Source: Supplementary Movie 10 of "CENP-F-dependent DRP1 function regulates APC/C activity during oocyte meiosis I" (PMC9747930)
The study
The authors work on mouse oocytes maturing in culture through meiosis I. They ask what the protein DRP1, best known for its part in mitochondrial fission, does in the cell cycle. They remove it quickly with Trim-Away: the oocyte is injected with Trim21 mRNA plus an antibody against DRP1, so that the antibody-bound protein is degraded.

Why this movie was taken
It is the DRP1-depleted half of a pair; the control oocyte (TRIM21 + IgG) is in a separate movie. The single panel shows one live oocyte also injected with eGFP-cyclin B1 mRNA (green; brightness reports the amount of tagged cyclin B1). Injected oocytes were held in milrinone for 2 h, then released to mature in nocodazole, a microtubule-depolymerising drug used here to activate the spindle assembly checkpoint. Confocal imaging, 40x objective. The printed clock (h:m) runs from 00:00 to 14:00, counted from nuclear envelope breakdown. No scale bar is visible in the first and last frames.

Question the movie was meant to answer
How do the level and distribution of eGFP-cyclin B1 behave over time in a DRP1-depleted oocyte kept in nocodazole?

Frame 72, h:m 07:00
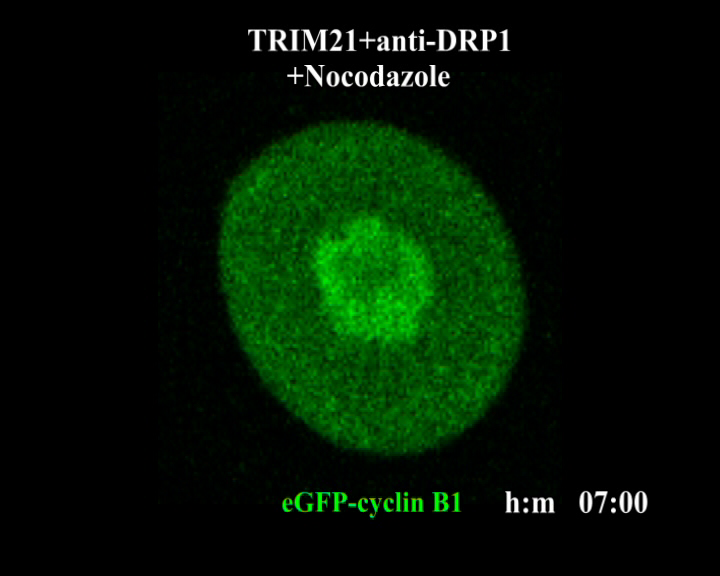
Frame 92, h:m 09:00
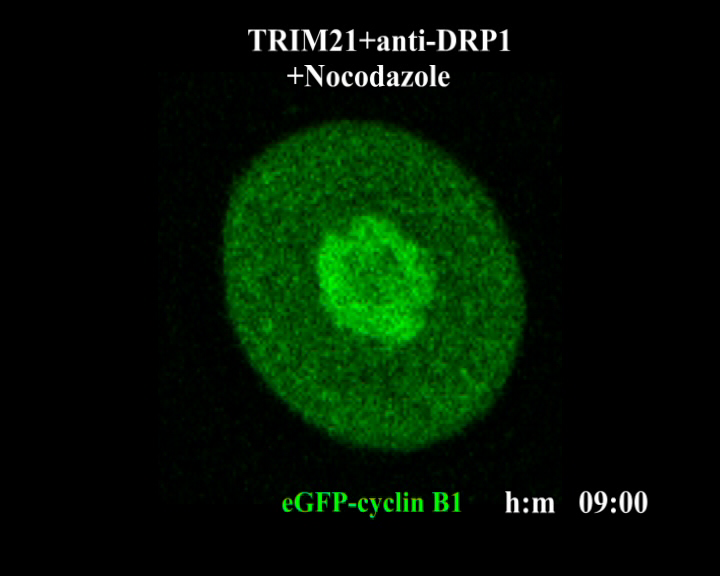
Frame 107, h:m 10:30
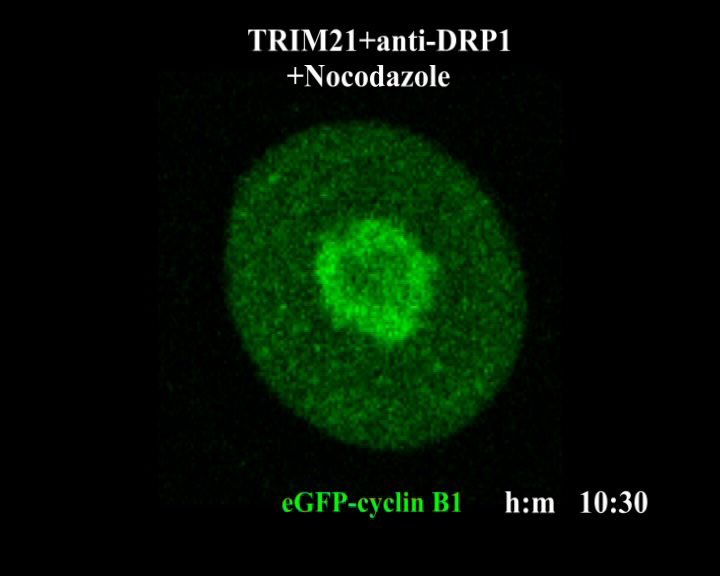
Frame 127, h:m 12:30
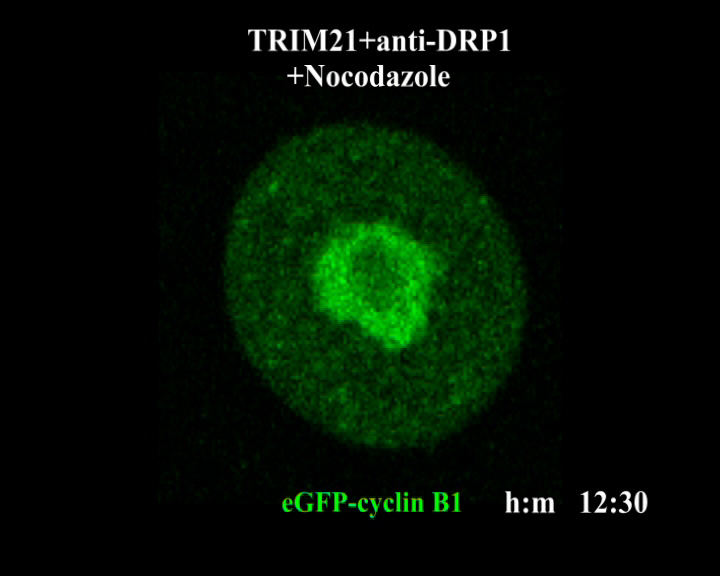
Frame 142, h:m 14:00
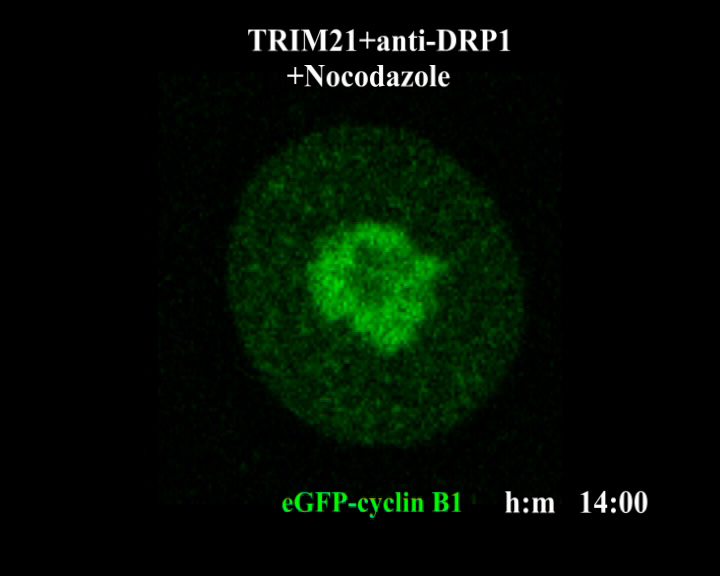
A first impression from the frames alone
Soluble cyclin B1 is lost while nocodazole is still present, after a long and apparently normal accumulation. Seen: eGFP-cyclin B1 in the outer cytoplasm rises to 8 to 8.5 h, plateaus, then falls to under 40% of its peak by 14 h. Established: unattached kinetochores should restrain APC/C-Cdc20, and my notes record that the companion IgG oocyte in nocodazole keeps accumulating. Inference: DRP1 loss does not prevent the checkpoint from starting but makes it fail to last. The onset, hours after an unperturbed oocyte would exit, looks like delayed leakage or slippage rather than absence of a checkpoint. This is one cell, and fading mRNA translation or basal turnover could contribute.

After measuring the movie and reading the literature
Arrested mouse eggs without DRP1 slowly lose cyclin
In one filmed mouse egg lacking DRP1 and held in a drug that should block division, cyclin B1 built up for about eight hours and then slowly fell, while one control egg kept accumulating it; the paper already plots this result.

First, what is untested: no APC/C inhibition in nocodazole, non-degradable cyclin, translation control or MAD2 time course was found, so the cause is inferred. Each movie is one oocyte.

Cyclin B1 holds an oocyte in meiosis I until APC/C destroys it. Without microtubules, unattached kinetochores should keep APC/C off. The first reader saw a DRP1-depleted oocyte accumulate tagged cyclin B1 in nocodazole, then lose it.

That is right (1 of 1). Outer-cytoplasm signal rises from 25.5 to 88.8 at 8 h, then falls at every step from 8.5 h to 34.5 at 14 h, 38% of peak after background subtraction. Quadrants, background and cell area exclude the obvious artefacts. The wording needs narrowing: the whole cell falls to 52%, because the central ring dims less, to 67%. The in-plane total halves, so this is not in-plane transfer to the ring.

The IgG oocyte rises six-fold (1 of 1). Until 8 h the two nocodazole oocytes rise almost together (ratio 0.95-1.11), so 'apparently normal accumulation' holds for this pair; in Fig. 5n the depleted mean runs slightly lower. Securin falls in the depleted oocyte (1 of 1), but IgG securin also falls late by about 13%.

Late failure, or a checkpoint weak throughout? Without nocodazole the depleted oocyte's cyclin B1 peaks at 3.5 h; with it, at 8-8.5 h. A synthesis-loss model puts peak loss at about half the rate without drug. This suggests some remaining restraint. Against it, depleted securin peaks near 5 h without drug and 6 h with it, and nocodazole oocytes start dimmer and accumulate faster. MAD1 and MAD2 are already low at 4 h, which fits constant weakness better than a checkpoint that starts fully and later fails.

The finding is in print. Text and Figs 5l,n report it, with n=3 per group, and 5l shows this oocyte. The graph falls by nearly half from about 9 h, more than the text's 'slightly' from 10 h. The authors conclude that DRP1 maintains the checkpoint, and show APC/C-dependence by blot at 6 h, without stated nocodazole.

Slow escape is also familiar: normal oocytes lose CDK1-free cyclin B1 in low nocodazole and securin from about 13 h, and waning MAD2 permits somatic slippage. What is left is a modest unremarked comparison of published curves, contradicted in part by securin. Matched oocytes with and without nocodazole, proTAME and a synthesis block would decide it.

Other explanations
1. Checkpoint-resistant destruction of surplus CDK1-free tagged cyclin B1. For: PMC6416240 shows it in normal oocytes at 100 nM nocodazole, less at 500 nM; I found no nocodazole dose in the passages read. Against: the brighter IgG oocyte does not fall (1 of 1). As sole cause about 15%; may be the pool that leaks.
2. Failing translation or mRNA loss. For: no translation control; unaddressed by the movie. Against: IgG oocyte rises to about 13 h; securin falls on another schedule. It also needs turnover of at least 0.17 per h. About 12%.
3. Bleaching, focus or display change. Against: background, area and quadrants stable, IgG not fading under the same schedule; ring retained. About 3%.
4. Movement into the ring. Against: in-plane total halves and ring dims; out-of-plane movement is untested. About 2%.
5. Dying cell or antibody off-target effect. For: ring becomes irregular late; no rescue in nocodazole seen. Against: n=3 in Fig. 5n. About 3%.

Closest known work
PMC9747930 (opened): nearest, the same result with n=3 and the same broad explanation. Left as new: only the comparison of DRP1-depleted cyclin B1 onset and rate with and without nocodazole.
PMC6416240 (opened, passages): normal mouse oocytes slowly lose CDK1-free cyclin B1 mutants in nocodazole, dose-dependently. Same: slow loss under drug. Differs: mutants, no DRP1.
PMC8280194 (opened, passages): securin declines gradually from about 13 h after GVBD in 150 nM nocodazole. Same: delayed slow escape in an otherwise normal oocyte. Differs: securin, later.
PMC7098889 (opened, passages): somatic slippage through gradual MAD2 loss and APC/C-CDC20. Same logic; different cells.
PMC3772928 (abstract opening only): cyclin B synthesis-degradation balance in slippage.

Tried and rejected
Splices (only the regular 5-fold repeats); saturation (none here; the IgG movie reaches up to 20% near-saturated pixels after 12 h, so its plateau is unreliable); drift or tilt; in-plane transfer to the ring; faster early cyclin loss in the depleted nocodazole oocyte (normalised depleted/IgG ratio 0.98-1.11 in the outer band and 0.95-1.00 whole-cell up to 8 h, so marginally below control by whole cell). Positive control: the same measure finds the known falls in Movies 1 and 2 (troughs 37% and 32% of peak). My first report gave the restraint reading 0.45; lowered after the securin comparison.

